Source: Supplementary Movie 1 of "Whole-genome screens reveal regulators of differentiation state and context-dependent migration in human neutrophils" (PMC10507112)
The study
The authors use pooled CRISPRi gene knockdown in the human leukaemia line HL-60, differentiated into neutrophil-like cells (dHL-60) with DMSO, to look for genes that matter for proliferation, differentiation and migration. They then film individual knockdown lines.

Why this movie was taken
It is a close-up comparison of two dHL-60 lines on a fibronectin-coated surface. Left panel: cells with a control sgRNA. Right panel: cells with an sgRNA targeting ITGB2, which encodes integrin β2 (CD18), a subunit of a cell-surface receptor that binds cells to their substrate. Both lines express dCas9-KRAB, the CRISPRi repressor. The images are phase contrast, with no fluorescent marker; bright halos are a normal feature of this optical method. The still images of this type were taken with a 100x objective and 1.5x extra magnification. The printed clock runs from 0 to 35 s over 71 frames, about 0.5 s apart. The clock and 10 µm scale bar apply to both panels.

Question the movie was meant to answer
How do the shape, surface contact and movement of ITGB2-knockdown cells on fibronectin compare with those of control cells?

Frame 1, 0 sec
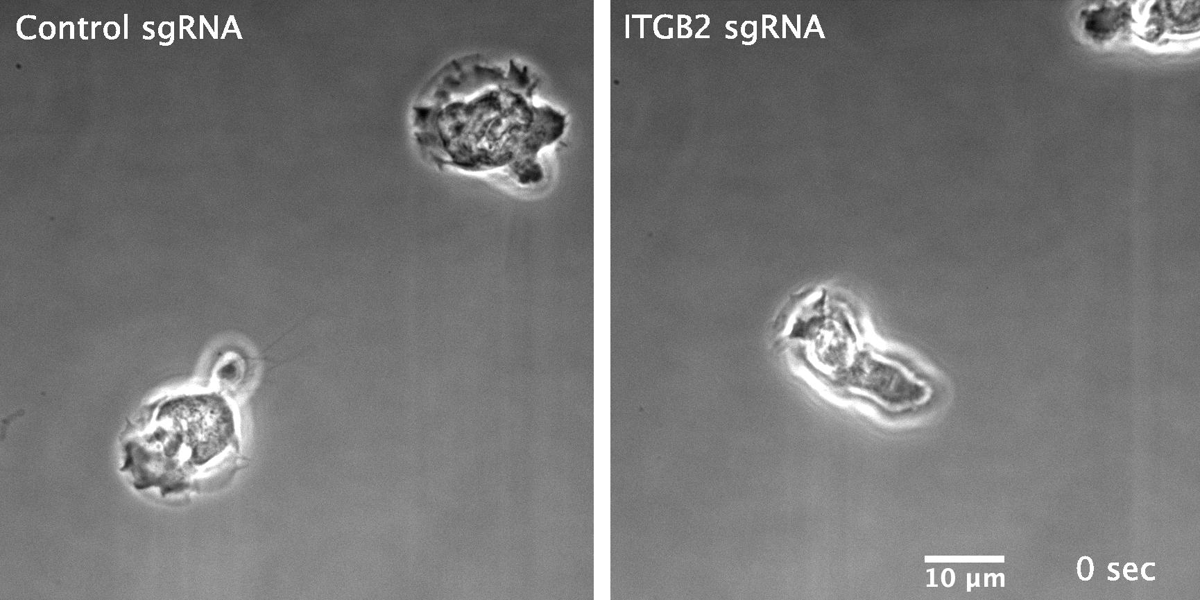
These neutrophil-like cells are built to crawl. In neutrophils generally, Arp2/3-driven actin polymerisation pushes out a thin front, while myosin II contracts the rear into a knob-like uropod. Integrins couple this machinery to the substrate: β2 pairs with α subunits, as in LFA-1 and Mac-1, and links through talin to actin, so the front can flatten and gain traction. β1 integrins also bind fibronectin, so losing β2 need not abolish all contact. The experiment asks how much of spreading and crawling depends on β2 when dCas9-KRAB represses ITGB2.

The cells are already polarised or ruffling in this first frame. Both control cells spread a thin, ragged-edged sheet beyond a granular body. The lower one has a ruffled front opposite a narrow-necked knob, probably its uropod, from which fine fibres trail; these are probably retraction fibres still stuck to the fibronectin, implying recent movement away from them. The fully visible ITGB2-knockdown cell is instead a narrow cylinder, about 20 µm long, with ruffles at one end and a smooth opposite end. Its strong continuous halo suggests a thick, poorly flattened body. It can evidently polarise, but whether it grips or moves cannot be judged yet.

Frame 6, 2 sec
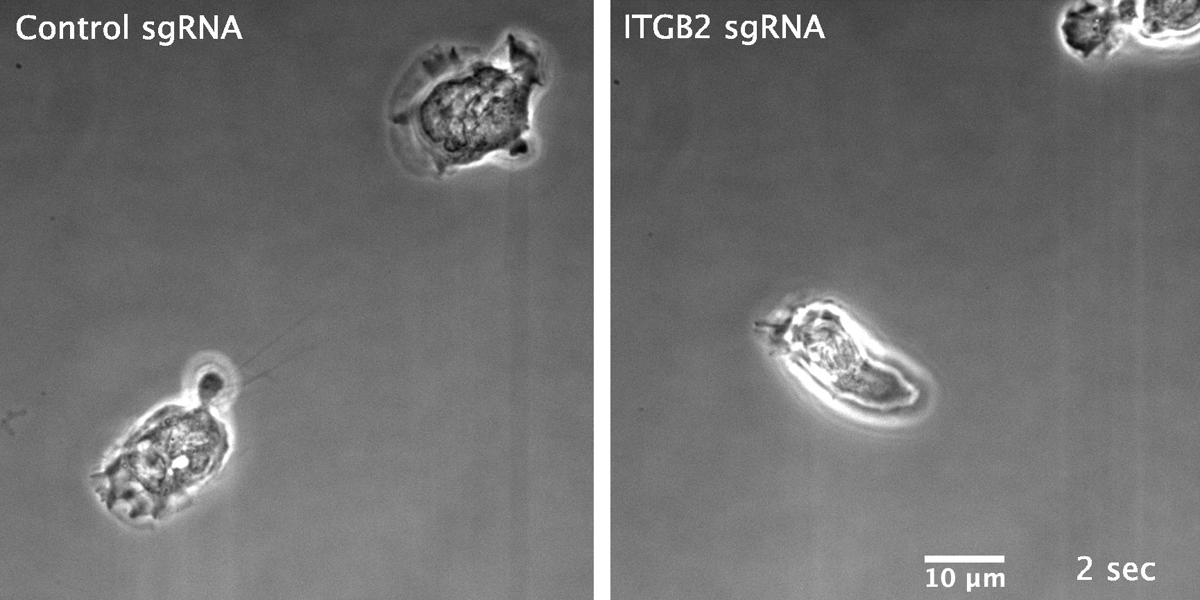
Both genotypes are moving with the ruffled end leading, but only the control cells couple that to a broad, flat front. The lower control cell advances about 3 µm and its knob follows across a narrow neck. The trailing fibres lengthen behind it, strengthening the reading that they are retraction fibres anchored to the fibronectin. In the upper control cell a thin sheet widens at the front as the pointed rear edge is pulled in by several micrometres, probably actin-driven protrusion paired with myosin II contraction. On the printed clock these displacements are fast for neutrophil crawling. The same control recording carries a clock running half as fast in the paper's Supplementary Movie 2, so true speeds are uncertain by a factor of two; distances and order are not.

The ITGB2-knockdown cell gathers its ruffles into a narrow tuft, its waist smooths out, and both ends shift about 2 µm the same way. It is therefore displaced, not merely stretching, so low β2 has not stopped protrusion or short-range movement. However, it spreads no comparable sheet and keeps its strong halo, consistent with weak substrate coupling. Crawling, sliding and pivoting on a limited contact all remain possible.

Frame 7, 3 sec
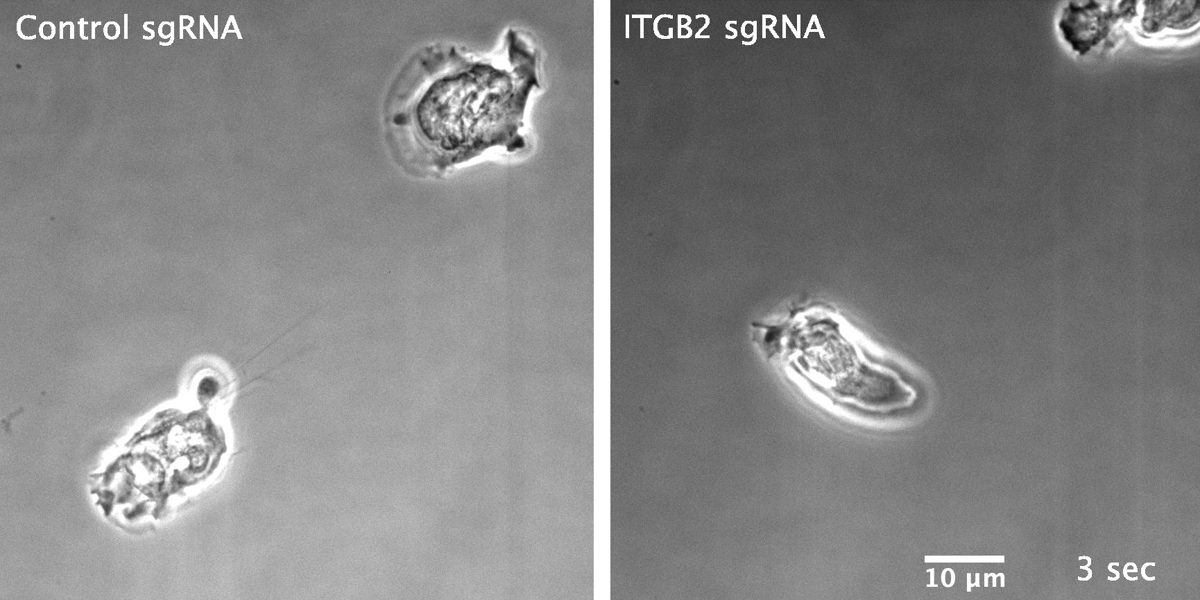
The control cells keep advancing at the front while they release at the back. The lower control cell moves only about 0.5 µm, front and knob together. The far ends of its trailing fibres stay put, which further supports reading them as retraction fibres fixed to the fibronectin. A short new fibre appears where its rear flank pulls in, so that edge is probably peeling off and leaving a tether. A rounded internal compartment, perhaps a nuclear lobe or vacuole, shifts toward the front, suggesting that cell contents are moving forward too. In the upper control cell the sheet, its dark ruffle, the granular body and most of the rear edge all advance by about 0.5 µm. Only the tall rear corner stays almost still, so it is probably the part of the rear still held by the fibronectin while the rest of the cell translates.

The ITGB2-knockdown cell remodels its leading tuft and lifts small ruffles beside it, but the smooth end hardly moves. Actin therefore probably remains active without producing a spread sheet. The interval is too short to call this slipping. The control panel brightens overall, so its stronger halos do not show thickening.

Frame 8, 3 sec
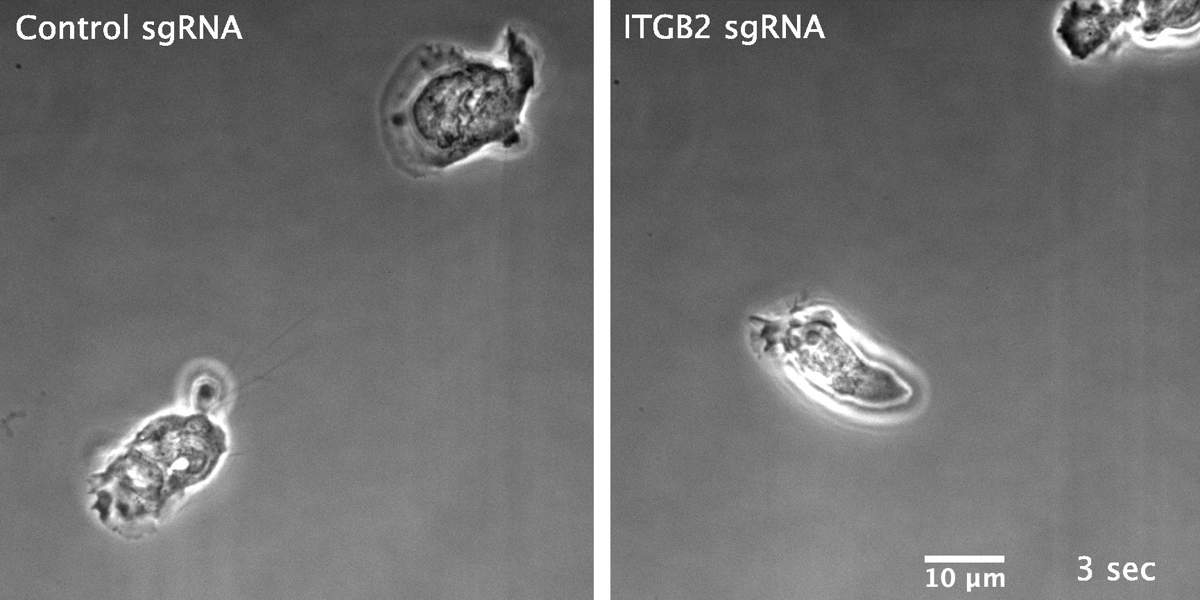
The upper control cell keeps translating while one corner of its rear stays behind. Its thin sheet, granular body and lower rear edge again advance together by about 0.4 to 0.7 µm, as in the previous half second, so protrusion and contraction are running in step. The tall rear corner still hardly moves and is being stretched into a pointed flap, probably because it remains stuck to the fibronectin. Myosin II activity itself is not visible. The dark ruffle inside the sheet moves less than the edge ahead of it and the body behind it, as expected if it stays loosely tied to the substrate or to actin flowing rearward.

The lower control cell pushes its thin front out slightly and the knob follows. Its retraction fibres keep their far ends in place; their fading follows the panel's dimming and does not show detachment.

The ITGB2-knockdown cell fans its tuft into several small ruffles, and its front and rear creep forward by about 0.8 and 0.5 µm. It still forms no flat sheet and leaves no visible trailing fibres, consistent with few firm attachments at the rear.

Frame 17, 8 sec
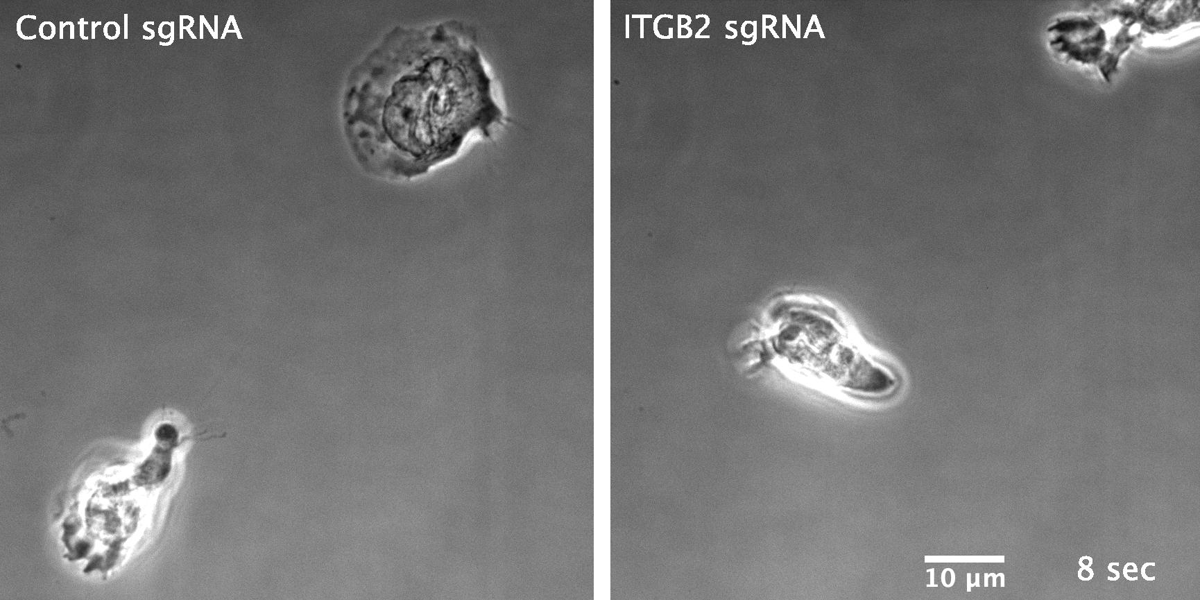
The control cells complete a cycle of rear release, while the ITGB2-knockdown cell mostly remodels in place. The upper control cell advances its front by about 5 µm as its tall rear corner collapses inward, leaving short fibres. Its sheet broadens and its halo weakens, so the cell is flattening as it moves.

The lower control cell's two thicker retraction fibres bend, shorten and swing round at about 6–7 s, and their remaining ends travel with the knob. Their adhesions have probably let go, or the fibres have snapped. One much finer fibre stays along the original line, so release is not complete. The knob moves about 7 µm, its neck lengthens, and the thin front gives way to compact ruffles. A blurred, dark lobe also stands off one flank from about 4 s, probably a ruffle raised above the fibronectin. A broad flat front is therefore not constant in control cells.

The fully visible knockdown cell reshapes its tuft and bulges at the flank with modest net travel until about 7 s, then both ends shift roughly 2 µm. The partly visible one pushes out a ruffled pad about 8 µm wide, which then narrows into points. Force generation persists without β2, but traction is probably intermittent.

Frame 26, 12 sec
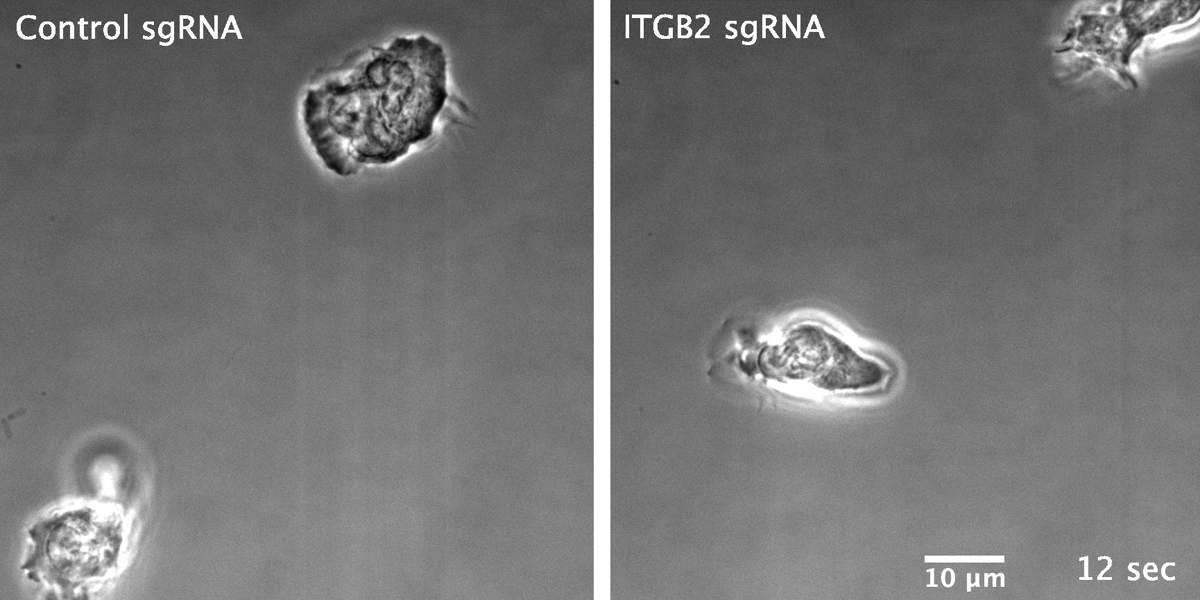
The lower control cell now frees its rear: the knob goes from dark and sharp to a bright blur with rings from about 10 s, so it has probably lifted off the fibronectin out of the focal plane. It also travels about 9 µm, roughly twice as far as the body, shortening the neck, as expected if myosin II pulls in a released uropod. The one fine retraction fibre that had stayed anchored is drawn out to about 14 µm behind the knob and then fades near it, while a faint distal piece stays in place.

The upper control cell advances about 5–6 µm while its rear moves about as far, and its thin sheet folds into a darker ruffled rim. Its rear fibres lengthen, but their tips move forward too, so they are probably slipping.

The ITGB2-knockdown cell can build a sheet after all, but holds it off the surface. From about 9 s a faint, blurred veil spreads around its tuft until it is roughly 12 µm across and 7–8 µm deep, while the rear advances only about 1 µm. HL-60 cells are known to make such free-standing actin sheets without a surface template (PMC5614560). By 12 s its rim folds and sharpens. Protrusion therefore outruns traction.

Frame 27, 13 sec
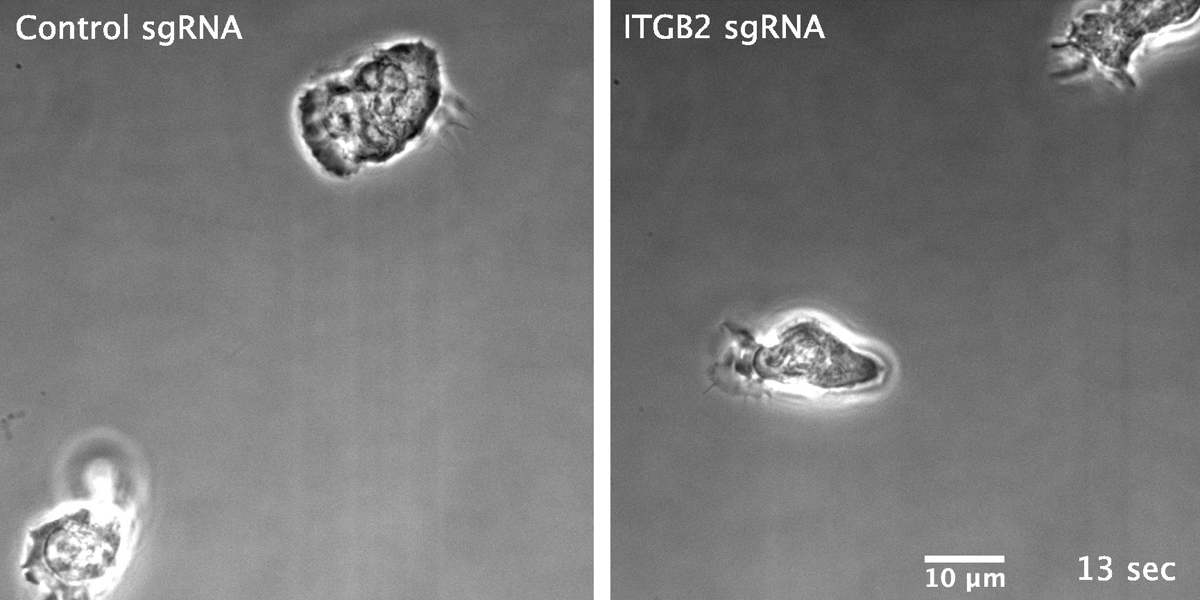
The cells mostly take a small step here, and the ITGB2-knockdown cell now lets its rear catch up. Its smooth end moves forward by about 0.7 µm while the tuft advances by only about 0.4 µm, so the cell shortens slightly. Contraction at the rear therefore seems to remain effective without β2, and the front resists enough not to be pushed visibly backward; another integrin, perhaps β1, or non-specific contact could provide that hold. The raised sheet gathers into smaller, sharper folds instead of settling flat, and a few short, straight fibres stand out beside it, perhaps filopodia. The partly visible knockdown cell likewise shows narrow, finger-like projections at its exposed end.

The upper control cell moves as a unit: its ruffled rim, internal compartments and rear each shift roughly 0.7 to 0.9 µm, so protrusion and retraction are nearly balanced. Its rear fibres still trail, with their tips creeping forward.

The lower control cell's body shifts about 0.5 µm, while its blurred knob swings about 1 µm, supporting a uropod that remains lifted and free.

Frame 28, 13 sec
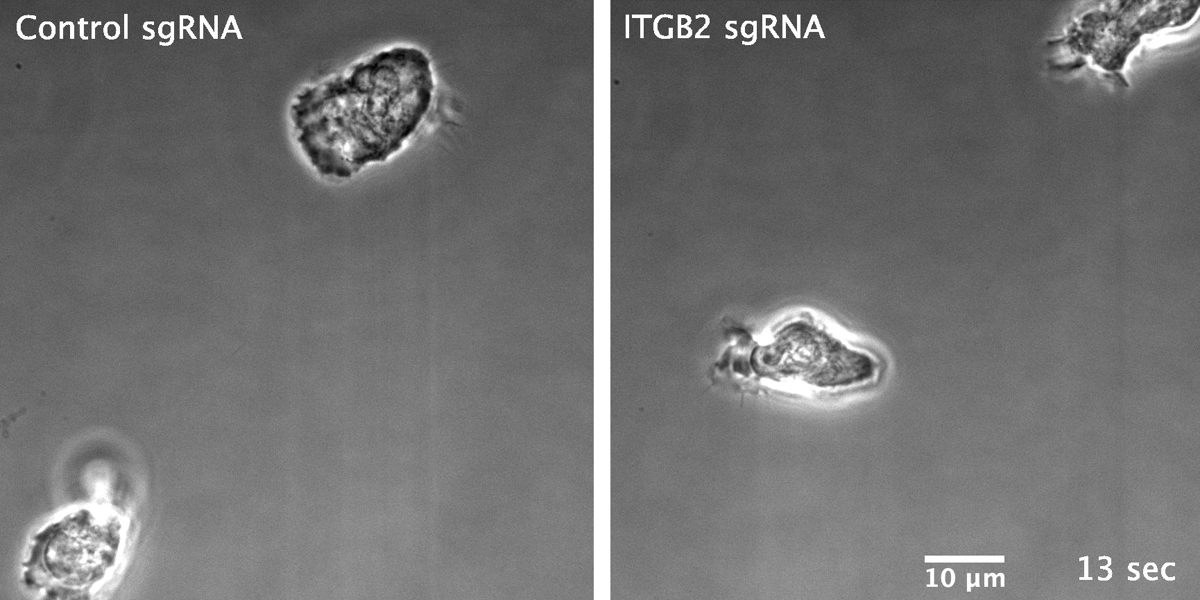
The upper control cell is still translating almost as a unit. Its front edge, rear edge and paired round internal compartments all advance by roughly 0.7 to 1 µm, so contraction at the rear is keeping pace with protrusion. The front rim becomes more finely scalloped, probably because actin-rich ruffles keep forming and folding back there. The rear fibres now travel about as far as the rear itself, or slightly farther. This strengthens the slipping interpretation: they are probably being dragged or reeled in, with little adhesion left to brake the cell.

The ITGB2-knockdown cell shortens again: its rear moves in by about 0.6 µm while the tuft's far edge stays nearly still. The front is therefore providing some hold, but the ruffles still do not flatten into a sheet. The partly visible knockdown cell shifts slightly toward its finger-like projections, so small displacements also occur there.

The lower control cell barely changes, and its blurred knob remains lifted.

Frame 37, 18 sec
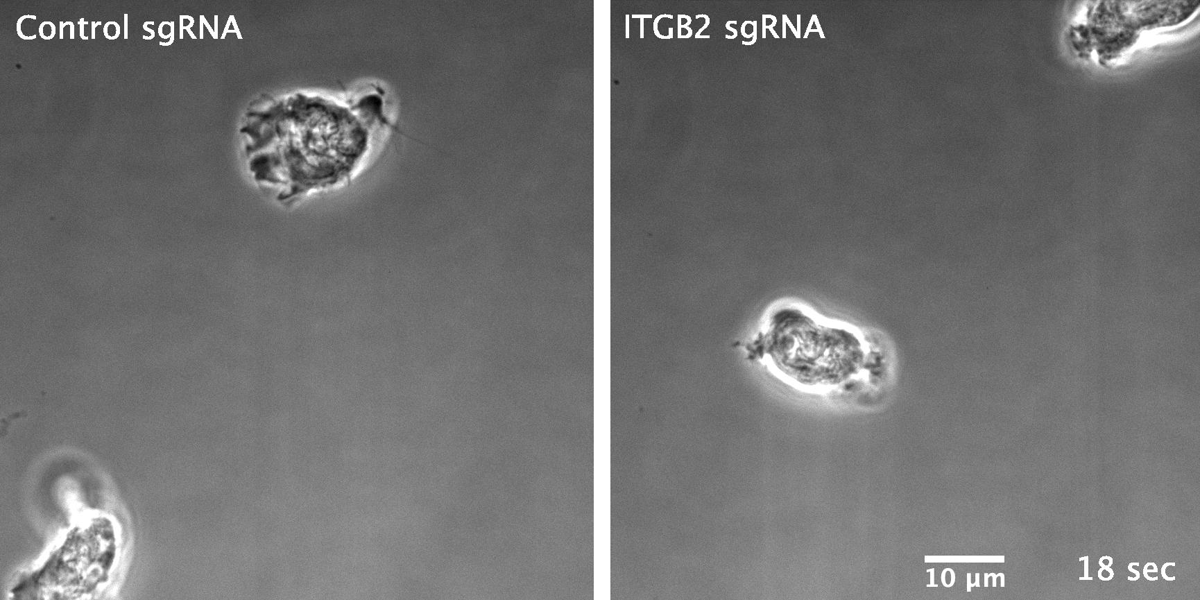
The upper control cell converts protrusion into travel and forms a distinct uropod, while the ITGB2-knockdown cell's front collapses. The control cell's front and body advance about 6–7 µm. From about 15 s its rear narrows into a dark knob, probably as myosin II contracts it. Its short fibres gather and reel in, leaving one long, thin tether by 18 s, so some rear attachment persists. The front rim breaks into separate folds, probably actin ruffles.

At about 15 s the knockdown cell's formerly smooth end darkens and sprouts ruffles, while its tuft is still present at the other end. The tuft then shrinks to a small spike by about 17 s, its tip pulling back about 3 µm while the body shifts by less than 1 µm, and a blurred bulge grows from the newly ruffled end. Both ends are briefly protrusive, so polarity is weakening or reversing, with poor traction a possible contributor. The front hold I inferred earlier was at best temporary. The partly visible knockdown cell also retracts its fingers, by about 2 µm.

The lower control cell elongates and moves forward, towing its still-lifted knob about 4 µm.

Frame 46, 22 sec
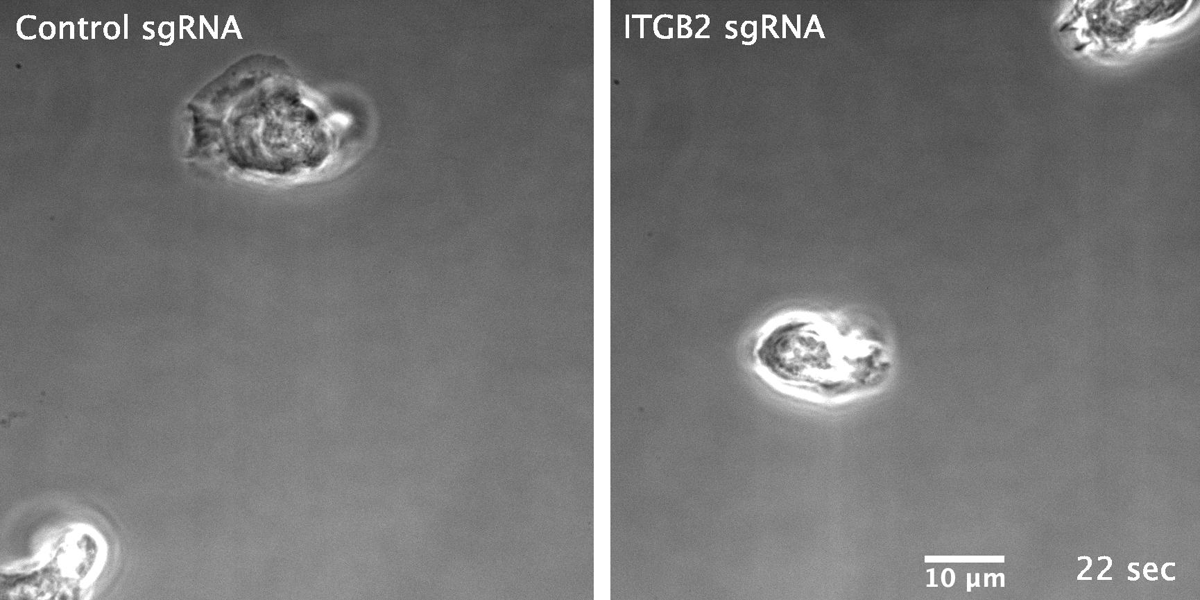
The upper control cell re-spreads while freeing its rear, whereas the ITGB2-knockdown cell loses its original front without gaining traction elsewhere. From about 20 s the control cell's compact folds open into a thin sheet that also widens along one flank, probably as new actin protrusions find adhesion. The front advances about 6–7 µm and the body's rear 4–5 µm. Its long tether fades from view and the knob turns from dark to a bright blur after about 21 s, so its uropod has probably released and lifted, as the lower control cell's did. The lower cell continues forward, its thick, bright rear rounding up behind the departing body.

The knockdown cell resorbs its spike by about 20 s, leaving that end smooth. Ruffles persist at the opposite end, but the body barely travels: protrusive activity has switched ends without yet reversing movement. Its strengthening halo suggests rounding or lifting, consistent with weak adhesion, though focus could contribute. The partly visible knockdown cell re-extends short fingers by about 1 µm, without a sheet.

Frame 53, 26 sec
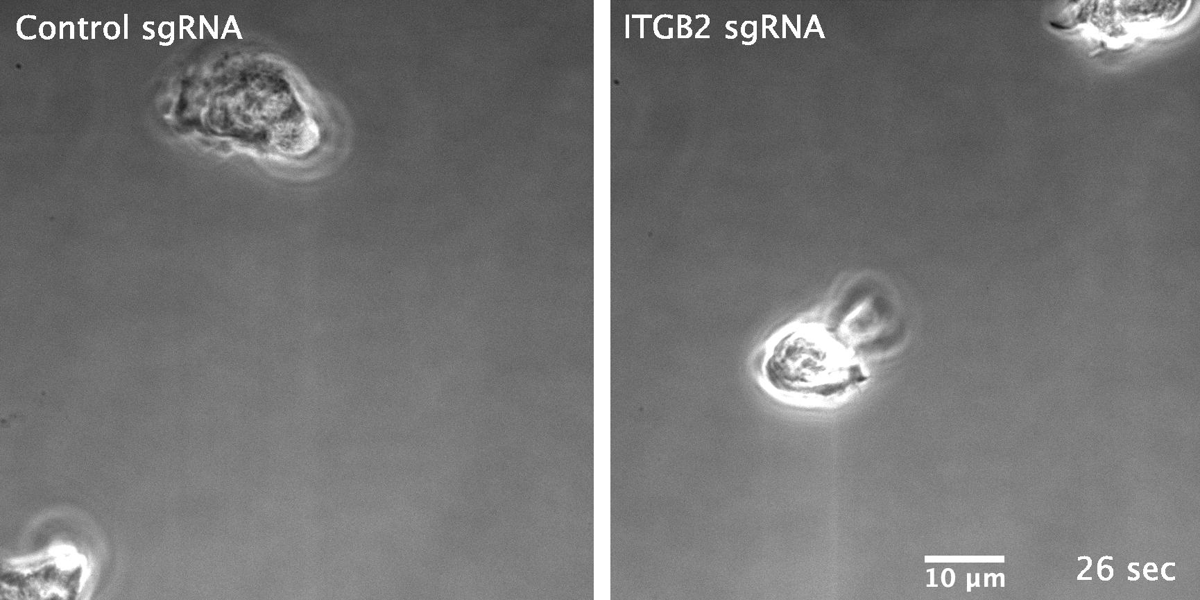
The ITGB2-knockdown cell now sends its protrusive activity upward instead of along the fibronectin, while the upper control cell gathers in its freed rear. From about 23 s the knockdown cell pushes a blunt lobe out beside its ruffled end. The lobe reaches roughly 8 µm by 26 s but is blurred and ringed, so it is probably raised off the surface. It could be an actin-filled pseudopod or a pressure-driven bleb; phase contrast cannot separate them. The smooth end stays almost still and the ruffled end pulls in about 3 µm, so the cell extends the lobe with little travel.

The upper control cell advances its front about 3 µm and its body slightly more. Its lifted knob is drawn in by about 25 s, leaving a broad, granular rear lobe, probably through myosin II contraction. Its flank sheet narrows into folds as the body moves into it, so spreading is again transient. The lower control cell's rear continues forward by about 2 µm.

